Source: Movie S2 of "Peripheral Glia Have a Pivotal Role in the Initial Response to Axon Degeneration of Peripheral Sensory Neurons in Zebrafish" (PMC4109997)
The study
The authors use zebrafish larvae expressing bacterial nitroreductase fused to mCherry (Ntr) in some sensory neurons of cranial nerves V, VII, IX and X. The prodrug metronidazole is converted by Ntr into toxic products, so it can be used to damage these neurons; the authors examine how other cells respond.

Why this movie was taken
It is an untreated control. A live, anaesthetised 4 days post fertilization mpx:gfp;Ntr larva was kept in fish water without metronidazole. GFP (green) is driven by the myeloperoxidase promoter, a neutrophil marker; only green is seen in the frames checked. Single panel, anterior left, dorsal top. In the paper's related figures of the head, the eye and otic vesicle are outlined; this movie carries no labels. Images were taken every 30 s for 30 min, starting 4 h after addition of fish water. The file has 366 frames, more than this interval gives (about 60), so frames may be repeated or blended. No scale bar or clock.

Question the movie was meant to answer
How do GFP-labelled cells behave over time in an untreated larva, in position, direction and speed?

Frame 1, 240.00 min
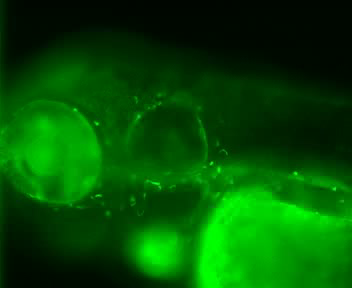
In this head of a 4-day larva, neutrophils marked by mpx-driven GFP patrol living tissue around the cranial sensory ganglia. Neutrophils are known to crawl through interstitial tissue by actin-driven protrusion at the front and myosin contraction at the rear. They turn often when no cue dominates, but migrate directionally toward damage signals such as hydrogen peroxide and chemokines. Nitroreductase in some sensory neurons of nerves V, VII, IX and X should be harmless without metronidazole, so this larva tests how neutrophils behave when those neurons are not deliberately injured.

At this moment the GFP-positive cells are scattered rather than massed at one site. Small cells lie along the margin of the otic vesicle, the dark oval behind the eye, with a loose group at its posteroventral corner, others in the tissue below it that probably includes the pharyngeal arches, and a few along the dorsal yolk border. Some are compact and others elongated or hooked, as expected of a mix of resting and crawling cells; each capture is held for several frames rather than blended with the next, so these curves are shapes caught at one moment. The broad glow of the eye and yolk is probably mostly autofluorescence, and the ventral patch in front of the yolk sits where the heart should be. One frame cannot show direction or speed.

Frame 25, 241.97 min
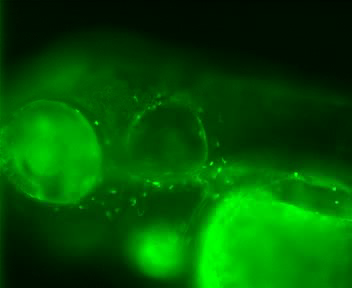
The neutrophils are behaving individually: most hold position while a few change shape or move, as expected when no strong shared cue is present. Just behind the otic vesicle, the hooked cell straightens, lengthens, then ends as a compact spot slightly more ventral. That fits a front extending and a rear retracting, probably through actin protrusion followed by myosin contraction. Below and behind the eye, one elongated cell first rounds up, then slides posteriorly and slightly dorsally from capture to capture toward the probable pharyngeal arches, lengthening again as it goes. If the eye is roughly 0.3 mm wide, it covers about 45 µm in 2 min, fast for a patrolling neutrophil, so a swap between neighbours in the longest step cannot be fully excluded.

The ventral of the posterior yolk-border cells steps anteriorly by about 15 µm at the end of the interval. Cells along the otic margin and in the posteroventral group stay nearly in place, so there is no collective movement toward the sensory ganglia. A small spot that brightens below the eye is more likely a cell coming into focus than a recruit. The loop below the otic vesicle has barely changed, so it weakens my reading of every curved shape as a crawling cell.

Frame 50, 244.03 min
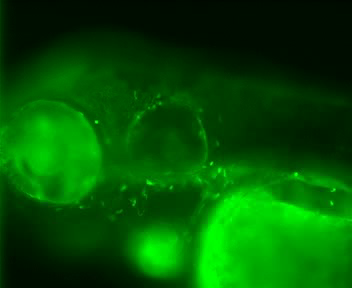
Several neutrophils are crawling, each on its own course, which is what patrol without a dominant shared cue should look like. Under the otic vesicle, one cell holds a thin anterior tip ahead of its bright body for over a minute. The body then slides forward into it between successive 30 s captures and becomes compact, so the delay probably reflects front anchorage before myosin-driven rear contraction.

In the posteroventral group, another cell stretches into an arc, then shortens farther ventrally, continuing the ventral drift noted earlier. Below the eye, a third moves posterodorsally by about 30 µm in 2 min on the rough eye-width scale, near 15 µm per minute, plausible for a neutrophil. A yolk-border cell edges anteriorly by about 15 µm.

Anterior, ventral and posterodorsal paths share no target, while cells along the otic margin and just behind the eye stay put. The small spot that brightened below the eye persists and lengthens, so it is a real cell, while the rounder cell beside it drifts posteroventrally and blurs, probably sinking out of the focal plane. Changes of depth can therefore mimic arrival or departure here.

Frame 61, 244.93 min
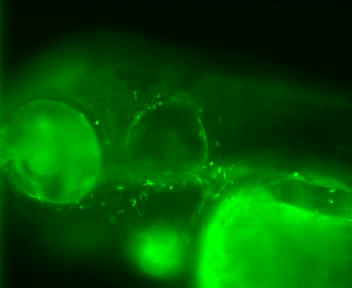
The neutrophils keep exploring locally: a few reshape or turn while the population stays spread out, as expected if local contacts, not one strong gradient, set each cell's front. Below and behind the eye, the cell that had probably been moving posterodorsally now shifts slightly anteriorly and flattens along that axis. By the same rough eye-width scale it covers about 10 µm in just under a minute. If it is the same cell, its protrusive front has probably been re-formed on another side, a turn that argues against a sustained attractant.

Under the otic vesicle, the cell that had rounded up spreads lengthwise again with little net travel, which suggests a new cycle of protrusion. In the posteroventral group, one cell draws out into a thin posteroventral extension while its brighter part barely moves, so this is probing more than migration.

Cells along the otic margin, behind the eye and on the anterior yolk border essentially hold position. Nothing accumulates around the sensory ganglia.

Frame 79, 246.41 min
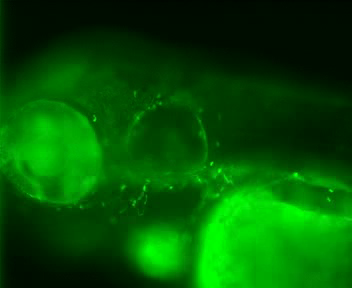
Neutrophils are switching individually between pausing and crawling. The cell just behind the eye, still until now, becomes hooked and slides dorsally and slightly anteriorly along the eye margin, mostly in the last minute. By the rough eye-width scale it covers about 15 µm, so its earlier stillness was a pause, and it probably broke symmetry to form a new front without any obvious cue.

Under the otic vesicle, the lengthwise cell branches, gathers into a dorsoventral body by about 246 min, then forms an anteroventral line by the next capture. It has probably kept one front and withdrawn the other. Part of the line is probably not this cell: an arched neighbour just ventral to it had already put an arm toward a stationary bright cell from about 245 min, and the new front runs into that arm. A fainter cell on the other side of the stationary cell also lengthens toward it.

In the posteroventral group, bright cytoplasm follows the thin extension posteroventrally. I called that probing; it now looks like the start of migration. The cell below the eye tilts and edges back posteriorly, while the otic margin cells stay put. These moves show no shared attractant across the head, although cells under the vesicle may be responding to one another locally.

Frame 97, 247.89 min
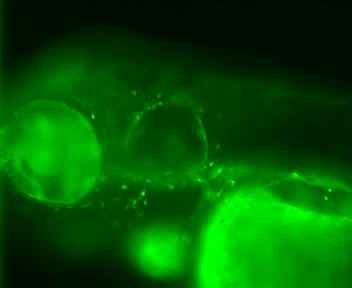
Several neutrophils finish a crawling step and become compact, so the rear seems to be catching up with the front. In the posteroventral group, the stretched cell withdraws its trailing part into the posteroventral tip and ends as a bright spot there. The tip itself barely advances, so this is probably myosin-driven contraction behind an anchored front. It supports the earlier reading that the extension had become migration.

Under the otic vesicle, the line-shaped cell holds its form for about half a minute, then shortens over about a minute into a bright body roughly 20 µm ventral to where its body had been. Its thin ventral arm had appeared to touch a stationary bright cell, and a fainter cell on the opposite side stretches into a strand that reaches the same cell by about 247 min. So two or three neutrophils briefly meet here, by chance or by a local cell-to-cell signal, though overlap in depth is possible.

The cell behind the eye loses its hook and slows, adding a little under 10 µm dorsally and anteriorly; the cell below the eye rounds up with a slight posterior shift. Two posterior yolk-border cells edge anteriorly. The otic margin cells remain in place, and outside that small meeting the paths show no common target.

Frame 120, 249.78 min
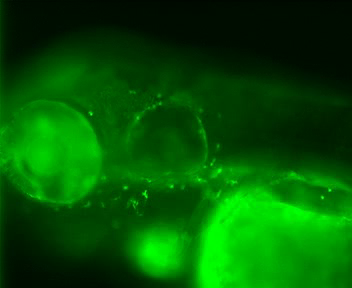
Neutrophils that had become compact are spreading again, probably starting new rounds of actin protrusion. Under the otic vesicle, one cell keeps a compact body for about a minute beside a thin ventral profile, which may be its own tail or a neighbour, then gains two or more short arms around a nearly fixed body. Competing fronts are probably probing before one dominates. The stationary cell below it and its visitors still lie together as a small multi-armed group, and no further cell visibly joins them. The posteroventral cell that had contracted at its tip also spreads, mainly along the anteroposterior axis, so its contraction ended one step rather than its activity.

The cell behind the eye continues dorsally and slightly anteriorly, about 10 µm by the rough eye-width scale, so it has kept its front for several minutes without drawing neighbours along. Of the two posterior yolk-border cells, the ventral one crawls anteriorly by a similar distance while the other holds still.

At the posteroventral corner of the otic vesicle, a compact cell that had been motionless stretches dorsally along the back of the vesicle, so stillness does not mark a cell unable to move. Most otic margin cells still stay put, with no gathering near the ganglia.

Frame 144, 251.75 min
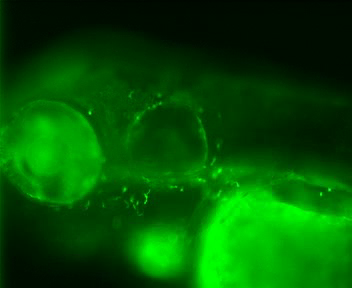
Neutrophils are resolving local probing into single, elongated shapes while the population stays spread out. Under the otic vesicle, the short-armed cell changes little for over a minute, then by the next 30 s capture becomes a long dorsoventral line, roughly 40 µm by the eye-width scale. One pair of opposite ends has probably won out over the other arms, supporting the competing-fronts reading; which end leads is not yet clear. The small multi-armed group beside it loosens into separate short profiles, so that meeting was temporary and did not grow.

The posteroventral cell curls from its anteroposterior spread into a hook over the yolk, so it is turning rather than continuing straight. The cell behind the eye almost stops, ending its dorsal run. The ventral yolk-border cell, previously heading anteriorly, shifts mainly dorsally by about 10 µm while its neighbour holds.

A cell just anterodorsal to the otic vesicle, which had been edging dorsally, lies flat, hooks and starts back ventrally, and one beneath the vesicle lengthens, so cells near this margin are not all inert. These scattered turns and pauses still suggest no shared cue, with no gathering near the ganglia.

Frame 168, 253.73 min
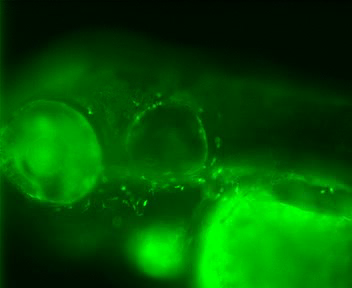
Neutrophils are committing to one end and pulling themselves in, each on its own course. Under the otic vesicle, the long line collapses into its ventral end within about a minute, then holds there. That answers which end won: the ventral end probably stayed anchored while myosin contraction retracted the dorsal part. Just anterodorsal to the vesicle, the hooked cell curves ventrally and slides toward the otic margin, roughly 30 µm by the eye-width scale in 2 min, ending with short arms. Its hook was therefore a turn leading into migration.

Over the yolk, the hooked posteroventral cell swings into a dorsoventral arc early on, then stays nearly in place and dims; it may be slipping out of focus. The cell behind the eye keeps its body still but puts out a thin dorsal extension, so its stop may be only a pause. The two posterior yolk-border cells shift only slightly. Despite two cells approaching or contacting nearby structures, there is no shared target and no gathering near the ganglia.

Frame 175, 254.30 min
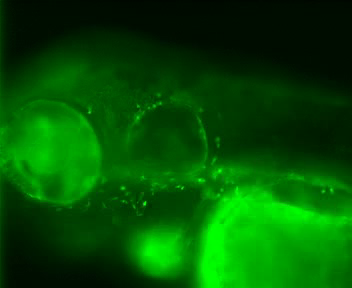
Most neutrophils are pausing over this half minute, and the clearest activity is one cell finishing a step. Just anterodorsal to the otic vesicle, the cell that had ended with short arms draws them in and becomes a compact spot slightly nearer the otic margin, a shift of under 10 µm by the rough eye-width scale. Its rear has probably contracted toward an anchored front, which extends the earlier turn into a short migration. It has not clearly joined the cells lining the vesicle.

Under the otic vesicle, the collapsed cell keeps its bright body in place. A faint thin strand appears dorsal to it, perhaps a new protrusion or a neighbour, but the whole image becomes blockier, so I would not call it a new front. The cell behind the eye makes no further dorsal progress, so its extension has not yet led to migration. The posteroventral group and posterior yolk-border cells also hold, with no gathering near the ganglia.

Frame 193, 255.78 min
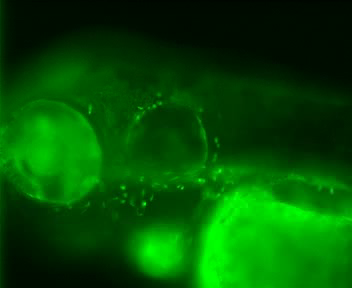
Neutrophils are leaving their pause one by one, so the previous stillness was a gap between steps. Just anterodorsal to the otic vesicle, the compact cell spreads again into a short, branched shape lying slightly more posterior along the margin, probably because new actin protrusions are testing several directions. The cell behind the eye lengthens dorsoventrally while its body shifts dorsally by only a few micrometres, which suggests its earlier dorsal extension is being kept as a front. Of the two posterior yolk-border cells, the anterior one edges anteriorly and slightly dorsally, about 10 µm by the rough eye-width scale, while its neighbour holds.

Under the otic vesicle, the collapsed cell's bright body stays put. A separate thin profile appears posterodorsal to it within about half a minute and persists, so it is more likely a neighbour entering focus than a new front, though a link cannot be excluded. Most margin and posteroventral cells barely move, and nothing gathers near the ganglia.

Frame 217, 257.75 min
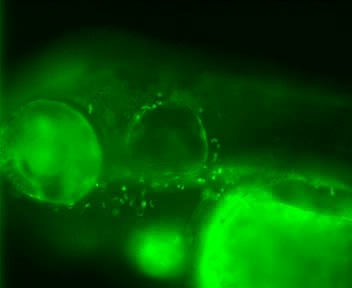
Single neutrophils go on turning and re-extending independently. Just behind the otic vesicle, a cell that held its place for well over a minute arches anteriorly toward the vesicle margin in the last 20-40 s, so it has probably made a new front on that side. Anterodorsal to the vesicle, the branched cell narrows into a short streak slightly more posterior, along the margin and next to the cells there. One protrusion has probably won, and the margin may guide it by contact, although the crowding makes it hard to separate from its neighbours.

Under the vesicle, the thin profile shifts ventrally by about 15 µm on the rough eye-width scale and curls, while the adjacent bright body stays put. This strengthens the view that it is a separate cell. Of the posterior yolk-border pair, the anterior cell edges farther anteriorly and dims, and its neighbour lengthens dorsoventrally. The cell behind the eye pauses. The paths still diverge, with no gathering near the ganglia.

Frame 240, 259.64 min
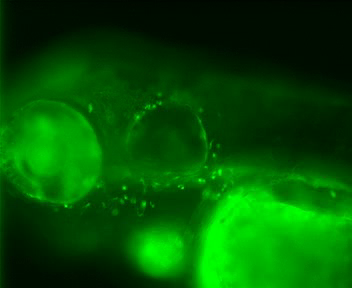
Neutrophils are converting earlier turns into short steps. Just behind the otic vesicle, the arched cell keeps its form for about 40 s, then opens into a slanted streak and slides anteroventrally until it lies close to the vesicle margin. By the rough eye-width scale it covers 15-20 µm, mostly in the last minute. The anterior arch noted earlier therefore probably did become a leading front. The cell just ventral to it barely moves, so a cue drawing both is unlikely.

Elsewhere, cells shorten. The posterior yolk-border cell that had lengthened dorsoventrally rounds up toward its ventral end, and the curled cell under the vesicle becomes compact beside the unmoved bright body. Rear contraction could explain both, though focus may contribute to the loss of the curl. Anterodorsal to the vesicle, the streak is replaced by compact spots along the margin, so I can no longer follow that cell with confidence. The cell behind the eye shortens with little travel. Nothing gathers near the ganglia.

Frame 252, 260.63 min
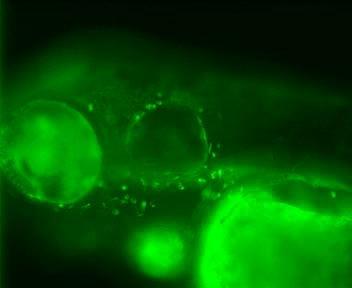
Most neutrophils are pausing again, while the cell that had arched toward the back of the otic vesicle finishes its approach. Over this minute it shifts only about 10 µm anteroventrally on the rough eye-width scale, slower than before, and its slanted body becomes a thin streak running almost parallel to the vesicle margin. Contact with the vesicle wall or surrounding matrix is probably turning its front along the surface, although these frames cannot show adhesion. The neighbours just posterior and ventral stay close by, so the cell has not drawn them along.

The cell behind the eye shortens into a round body with almost no travel, so its rear has probably retracted toward a front that is no longer advancing. The posterior yolk-border cell and the compact cell under the vesicle also hold. The thin loop below fades slightly, but the picture is blockier, so I would not read that as retraction. Nothing gathers near the ganglia.

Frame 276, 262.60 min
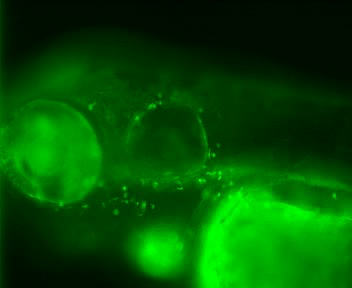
Neutrophils are alternating again between sliding and probing, and the cell at the back of the otic vesicle supports the surface-guidance idea. Its thin body slides ventrally, nearly parallel to the vesicle margin, by 10-15 µm on the rough eye-width scale. Most of that travel is over within about a minute; then it holds beside its compact neighbour, which has barely moved. This fits a front redirected along the margin rather than drawn into the vesicle, although adhesion itself is not visible.

The cell behind the eye, which I said had a front that was no longer advancing, puts out a posterodorsal arm after about a minute and keeps it while its body hardly moves. Its rounding was a pause, probably followed by renewed actin protrusion.

Against the underside of the vesicle, toward its posterior half, a different compact cell from the bright body farther below flattens into an anteroposterior bar with little travel. In the posteroventral group, one cell sends a zigzag extension anteriorly toward the vesicle's corner and its neighbour grows a ventral tail; both persist over successive captures, so they are probably new fronts on two diverging courses. The posterior yolk-border cell elongates dorsoventrally almost in place. Nothing gathers near the ganglia.

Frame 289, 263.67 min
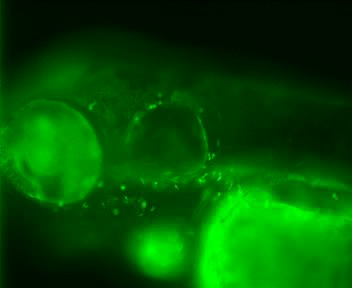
Neutrophils are again contracting or re-extending one by one. At the back of the otic vesicle, the thin cell draws in its dorsal part within about 30 s and becomes compact beside its ventral neighbour, then both hold. Its rear has probably contracted toward a front anchored along the margin, ending the ventral slide described earlier. The cell just dorsal to them turns into a faint streak only at the end, too abruptly to call migration.

In the posteroventral group, the anterior extension separates from the cell behind it, bends and crosses anteroventrally by nearly 20 µm on the rough eye-width scale, until it touches or overlaps a stationary bright cell at the vesicle's corner. It now reads as a thin crawling neutrophil, and the cell it reaches shows no movement toward it.

On the underside of the vesicle, the bar-shaped cell shifts anteriorly by about 10 µm and tilts, so its flattening probably prepared this step. The posterior yolk-border cell adds a short posteroventral foot while its body stays put, which fits probing. The cell behind the eye keeps its posterodorsal arm but has not followed it.

Thin profiles over the anterior yolk sharpen suddenly with the whole image, so I would not count them as arrivals. Beyond that one contact, nothing gathers near the ganglia.

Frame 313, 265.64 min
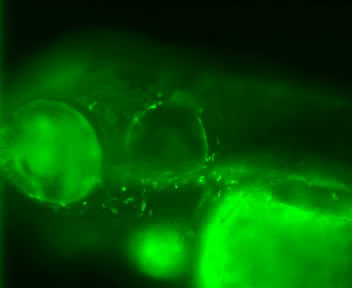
Most neutrophils pause while one completes a stretch-and-contract step beside the anterior yolk. Its thin, wavy profile gathers into a clear arch by about 264.7 min, then thins, and by the final capture a short anteroposterior bar replaces it, just dorsal and slightly anterior to the yolk edge. If they are the same cell, its centre has shifted roughly 20-30 µm on the eye-width scale, and its rear has probably contracted by myosin toward a dorsal front. The previous note dismissed the thin profiles here as image sharpening; at least one now looks like a stretched neutrophil, though not an arrival from elsewhere.

At the back of the otic vesicle, the pair that had been holding starts to move again: the cell nearer the margin slides ventrally by about 10 µm along it, while its partner lengthens dorsoventrally. At the posteroventral corner, the thin cell lies against the stationary bright cell for about 1.5 min, then the two appear as one larger spot, so it has probably shortened onto or over its neighbour.

The bright body below the vesicle lengthens dorsoventrally almost in place, which fits probing rather than migration. The cell behind the eye keeps its arm without following it. Apart from these small contacts, nothing gathers near the ganglia.

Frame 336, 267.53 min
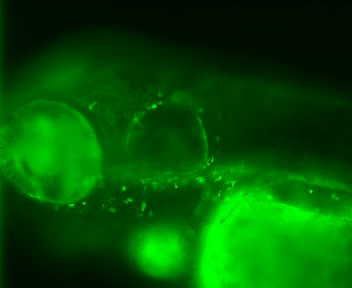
One neutrophil is now migrating steadily while most others pause. Along the ventral eye margin, a compact cell slides posteriorly in small steps throughout the interval, about 25-30 µm on the rough eye-width scale, or near 15 µm per minute. Its front has probably stayed polarised along the eye surface. It closes on a small cell ahead that does not move, so there is no sign of a cue acting on both.

Behind the otic vesicle, the pair goes on sliding ventrally along the margin toward the posteroventral corner, by roughly 10 µm, the two cells keeping close together. Following the same surface at the same time again suggests guidance by the margin, though a weak local cue could do the same. Beside the anterior yolk, the cell that ended as an anteroposterior bar tilts and gains a ventral arm, suggesting that it is testing a new front after contracting. The faint streak behind the otic vesicle becomes a compact spot in place, which fits a cell shortening.

A bright compact cell emerges from the dorsal yolk border by about 266.1 min, anterior to the posterior yolk-border cell, and moves ventrally by about 15 µm. It may be the neighbour that dimmed earlier while moving anteriorly along that border, but a different cell entering focus is equally possible. The cell behind the eye holds, and nothing gathers near the ganglia.

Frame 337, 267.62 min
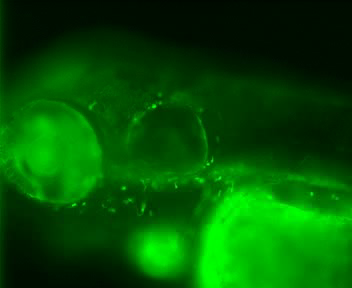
The neutrophil along the ventral eye margin takes another posterior step while nearly every other cell holds, which suggests that it keeps the same front. It moves about 8 µm on the rough eye-width scale and narrows the gap to the small cell ahead, which still does not move. The labels put only about 5 s between these images, too short for a crawling neutrophil to cover that distance. The jump is more likely one new 30 s capture, giving roughly 15 µm per minute, in line with the earlier pace.

The bright cell over the dorsal yolk, anterior to the posterior yolk-border cell, shifts slightly ventrally and stays in view, so it is a real cell, although its origin remains unresolved. The loop and thin profiles under the otic vesicle change in crispness as the picture becomes blockier, so I would not read new protrusions there. Nothing gathers near the ganglia.

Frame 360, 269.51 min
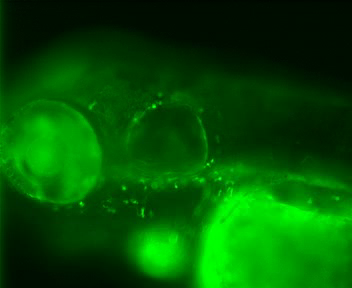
The neutrophil sliding along the ventral eye margin catches up with its stationary neighbour, so its directed run ends in apparent contact. It closes the gap over about 1.5 min, roughly 25 µm on the eye-width scale, matching its earlier pace, and the two then appear as one compact spot. They may be touching or overlapping in depth; fusion is unlikely. The meeting could be chance along a shared surface or a local cell-to-cell signal, but no other cell converges there.

Below the otic vesicle, the bright body slides ventrally by about 15 µm while its dorsal strand fades, then holds as a dorsoventral bar beside and over the loop. Rear contraction probably carried it forward. The loop lay in this place while the body was still well dorsal to it, so the cell has moved onto a separate, static structure rather than being the loop itself.

The pair behind the otic vesicle stops at the posteroventral corner. The cell over the dorsal yolk continues ventrally, about 20-25 µm, and dims. The cell behind the eye and most otic margin cells hold, and nothing gathers near the ganglia.

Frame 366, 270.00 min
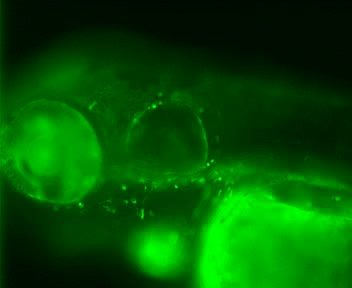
The neutrophils are mostly pausing in this last half minute, so the recording ends between crawling steps. Below the otic vesicle, the cell that slid ventrally keeps its dorsoventral bar shape nearly in place. The apparently paired cells at the ventral eye margin remain one compact spot, with a shift of only a few micrometres. Their contact or overlap has therefore lasted this long without drawing in a neighbour. The pair behind the otic vesicle and the cell behind the eye also hold. The cell over the dorsal yolk takes one more ventral step of under 10 µm and dims further; it had been dimming while it moved, so it is probably sinking out of the focal plane rather than dying or leaving abruptly.

Over the whole 30 min, individual cells moved at roughly 10-20 µm per minute during steps, between long pauses and along differing paths. This fits locally guided patrol with fronts that repeatedly form and collapse, probably without a strong shared damage signal. A few cells met briefly, but no growing cluster is visible where the cranial ganglia should lie, although the neurons themselves are not shown.

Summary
Neutrophils in this untreated head patrol singly. Each probably pushes out an actin-rich front, anchors it, contracts its rear by myosin, pauses and picks a new front; the frames show the shape cycles, not these molecules. At 240 min the cells lie scattered around the otic vesicle, below the eye and on the yolk border. One yolk-border cell drifts anterodorsally by about 85 µm until about 257 min. The cell behind the eye stays still until about 245 min, then climbs dorsally along the eye margin by roughly 50 µm, with pauses, and nearly stops after 256 min. Under the otic vesicle, a cell branches, becomes a line by about 251.3 min and collapses into its ventral end within a minute. Between 258 and 263 min another cell approaches the back of the vesicle and slides ventrally along it; from about 264.5 to 267.6 min it and its neighbour slide farther, to the posteroventral corner. From about 266 to 269.5 min one neutrophil follows the ventral eye margin posteriorly until it meets a neighbour. Most cells pause at any moment, and the population remains dispersed at 270 min.

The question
The movie answers this partly. Position is clear: the frames at 240.00, 247.89, 255.78, 263.67 and 270.00 min show a similar dispersed arrangement. Some neutrophils lie posteroventral to the otic vesicle, probably near the IX and X ganglia, from the start, but that group does not grow: about 19 bright spots at the start and at the end, varying between about 14 and 21. Directions diverge (244-247 min), with short straight runs (265.6-269.5 min) and no common target. Speed during steps is roughly 10-20 µm per minute, with long pauses that lower the average; the yolk-border cell's net progress is only about 5 µm per minute. Speeds rest on an assumed 0.3 mm eye and on one new image every 30 s, repeated about six times in the file. Focus changes, compression and crowding prevent complete tracking. Without a treated larva here, this shows only the baseline. In metronidazole-treated larvae, cell death and early axon degeneration fall in the first 5 h and macrophage recruitment at 5-18 h (PMC4749159), so this window, from 4 h, would fall late in the first phase.

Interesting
1. Tissue surfaces may guide neutrophils. Cells run along the eye margin, and two slide together down the back of the otic vesicle. I am moderately sure of the paths, less so of contact guidance, since projection could align them. Confocal stacks with labelled basement membrane, plus integrin inhibition, would test it.

2. Contact does not trigger swarming. Cells appear to meet below the otic vesicle (about 247 min, separating by 251 min), at its posteroventral corner (263.7-265.6 min) and at the ventral eye margin (by about 269 min), and no growing cluster follows. At zebrafish tail wounds, loss of leukotriene B4 signalling reduces late neutrophil recruitment (PMC8298094); here that relay may be off. Confidence is moderate that no swarm forms, low that the cells truly touch, since they could overlap in depth. Longer 3D imaging, with and without added leukotriene B4, would help.

3. Many otic margin spots barely move for 30 min while nearby cells crawl. They could be resting neutrophils, or autofluorescent pigment cells or debris. One motionless cell at the posteroventral corner begins to crawl at about 249 min, so at least some still spots are resting cells. I am fairly sure of the stillness, unsure of identity for the rest. Non-transgenic siblings, spectral imaging, a second neutrophil marker such as lyz, and tail wounding to see whether they mobilise would decide.

